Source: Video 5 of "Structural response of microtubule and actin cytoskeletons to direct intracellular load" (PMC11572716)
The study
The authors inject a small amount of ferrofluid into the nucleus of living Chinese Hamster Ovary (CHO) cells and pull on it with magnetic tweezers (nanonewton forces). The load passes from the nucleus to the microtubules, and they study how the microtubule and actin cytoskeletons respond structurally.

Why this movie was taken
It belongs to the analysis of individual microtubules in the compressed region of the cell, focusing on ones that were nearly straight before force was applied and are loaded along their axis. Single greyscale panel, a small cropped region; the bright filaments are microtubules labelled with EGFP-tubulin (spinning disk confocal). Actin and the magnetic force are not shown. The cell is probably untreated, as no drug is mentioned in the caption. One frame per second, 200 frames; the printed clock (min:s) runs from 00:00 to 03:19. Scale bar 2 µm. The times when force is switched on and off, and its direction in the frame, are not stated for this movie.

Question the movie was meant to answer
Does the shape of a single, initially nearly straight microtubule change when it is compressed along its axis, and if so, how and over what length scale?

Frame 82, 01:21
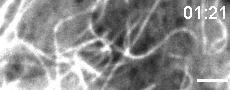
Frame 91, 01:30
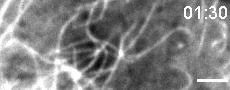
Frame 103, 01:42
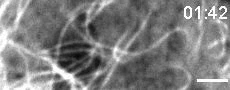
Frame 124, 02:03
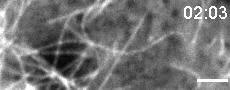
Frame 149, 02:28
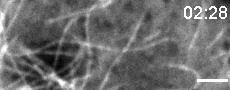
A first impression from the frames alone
The buckle outlasts the abrupt recoil: near-side microtubules spring back within seconds while the S keeps its height, then decays slowly at nearly constant spacing. Seen: near-side microtubules jump back at about 01:25-01:26, but trough-to-crest height barely falls by 01:30. It then declines over about two minutes while trough and crest stay about 3 µm apart, at least until 02:28. Established: a bent microtubule alone in fluid should straighten quickly, and lateral elastic support sets a short buckling wavelength. Inference: the shape is held by slowly yielding surroundings or crosslinks around the filament, not by the end load alone. Spacing may be set once at buckling and amplitude relaxed afterwards, so a fit of shape alone would misread the current force.

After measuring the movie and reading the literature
Buckled microtubule relaxes slowly after force release
In the one microtubule that could be followed, the wave made by pushing on it took over a minute to flatten after the push stopped, while the surrounding cell region, which had also been compressed, returned slowly and only partly.

One filament, in one cell and one release, supports this report, and the experiments that could settle the cause (release of traced buckles with actin disrupted, ATP depleted or crosslinkers perturbed) cannot be run here.

A microtubule pushed along its length buckled into a short wave. The image jumps at about 21 s and 85-86 s, matching the force ON and OFF periods of the paper's Fig. 3c,d for this filament. The magnet switches in about 40 ms.

Slow decay is seen. The S is 1.82 µm high at release, 1.31 µm at frame 124 and 0.70 µm at 149. An anchor-free measure taken away from the overlapping strand falls from 1.83 to 1.16 and 0.58 µm at the same frames. Spacing is 3.07 ± 0.14 µm over that time, though late extrema are shallow.

The contrast in the finding is not seen. Near-side microtubules recover only 10-22% of their 1.8-2.0 µm displacement in 5 s, and about half remains at frame 124. Video 1, the only other release, likewise shows a partial quick recoil and then a slow return. The paper's nucleus does the same (Fig. 1c).

The filament is therefore still held short long after the force ends. Its excess length follows remaining near-to-far compression (R² 0.975; linearly detrended r 0.86-0.93 over four boundary pairs). Several measurements speak against boundary return as the whole answer. Curved detrending lowers r to 0.36-0.57, and to about zero to 0.30 for height squared. Under constant load, height grew from 1.61 to 1.80 µm while compression did not rise. The S flattened more completely than the region recovered. I give boundary return 55% as main cause, with local resistance or sliding also likely to contribute. Mechanism is untested.

An early lag, with the S keeping its height while compression fell, looked like the novel part. It did not survive: the anchor-free measure is down to 89% by frame 95, and compression is at 71-95% depending on which regions are compared.

The paper already plots the main behaviour. Fig. 3c shows the wavy filament at 94 s with force off, Fig. 3d shows amplitude decaying near a fixed wavenumber, and the Fig. 1a cartoon draws wavy microtubules after force off. The text treats only buckling onset and wavelength. Outside it, the nearest opened paper reports bends held and then released over tens of seconds by pinning and friction.

Verdict: real slow relaxation in 1 of 1 traced filament, mistaken contrast, already in the source figures, and nothing new established.

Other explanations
1. Local hold by slowly yielding surroundings or crosslinks (first reader): about 25% as main cause. For: growth of height at constant load and greater height after release than during loading at equal near displacement (about 1.9 against 1.4 µm at 1.4 µm); steady spacing. Against: its premise, prompt near-side recovery, is wrong, and the early lag is not robust (next point). A drag-only estimate with assumed bending stiffness (20 pN µm²) and drag (3 pN s/µm²) gives about 0.1 s, so some constraint beyond cytosol drag is needed, but a shortened boundary is one too (inference).
2. Trough overlap artefact: explains the post-release rise and probably much of the apparent 10-s lag; not the slow decay, which the clean crest and anchor-free trace also show. Under 5% for the whole effect.
3. Filament sliding, growth, shortening or motor pinning: about 15%. The S translates left after release and bends held by transient pinning for 20-40 s are known. Tip and motors are not visible here.
4. Slow force removal: under 3%; 40 ms switching.

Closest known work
PMC11572716 (source; opened): nearest. Same filament and release, decay and near-fixed wavenumber plotted in Fig. 3c,d; no comment on what holds the shape.
PMC4790857 (opened, passages): nearest outside paper. In LLC-PK1 cells, dynein-driven bends keep their shape for some time and relax on unpinning (20-40 s, occasionally 1 min), with large lateral friction. Differs: endogenous force and no external load release.
PMC3187798 (opened, passages): theory of high-mode buckling with lateral support; no release kinetics.
PMC4657045 (abstract only): buckling on an elastic medium in vitro.
Brangwynne 2006, Robison 2016 and Bonakdar 2016, cited by the source, were not returned or opened.
Left as new: nothing established; only a comparison of buckle decay with measured boundary return in one filament.

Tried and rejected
Early lag of about 10 s, which I first kept: downgraded, because the anchor-free trace does not show a flat phase and one boundary pair (nearL minus S) stays at 95% at frame 95; excess length tracks that pair even in frames 86-94 (R² 0.75). Post-release rise in height: rejected as strand overlap. Strong R² as proof of cause: rejected after curved detrending. First automatic trace jumped to crossing strands near the trough, so only its part right of x = 140 was reused. Phase correlation failed on a software option and was replaced. Exponential decay rejected: free fit 267 s with a meaningless offset. Video 1 buckles too crowded to trace.

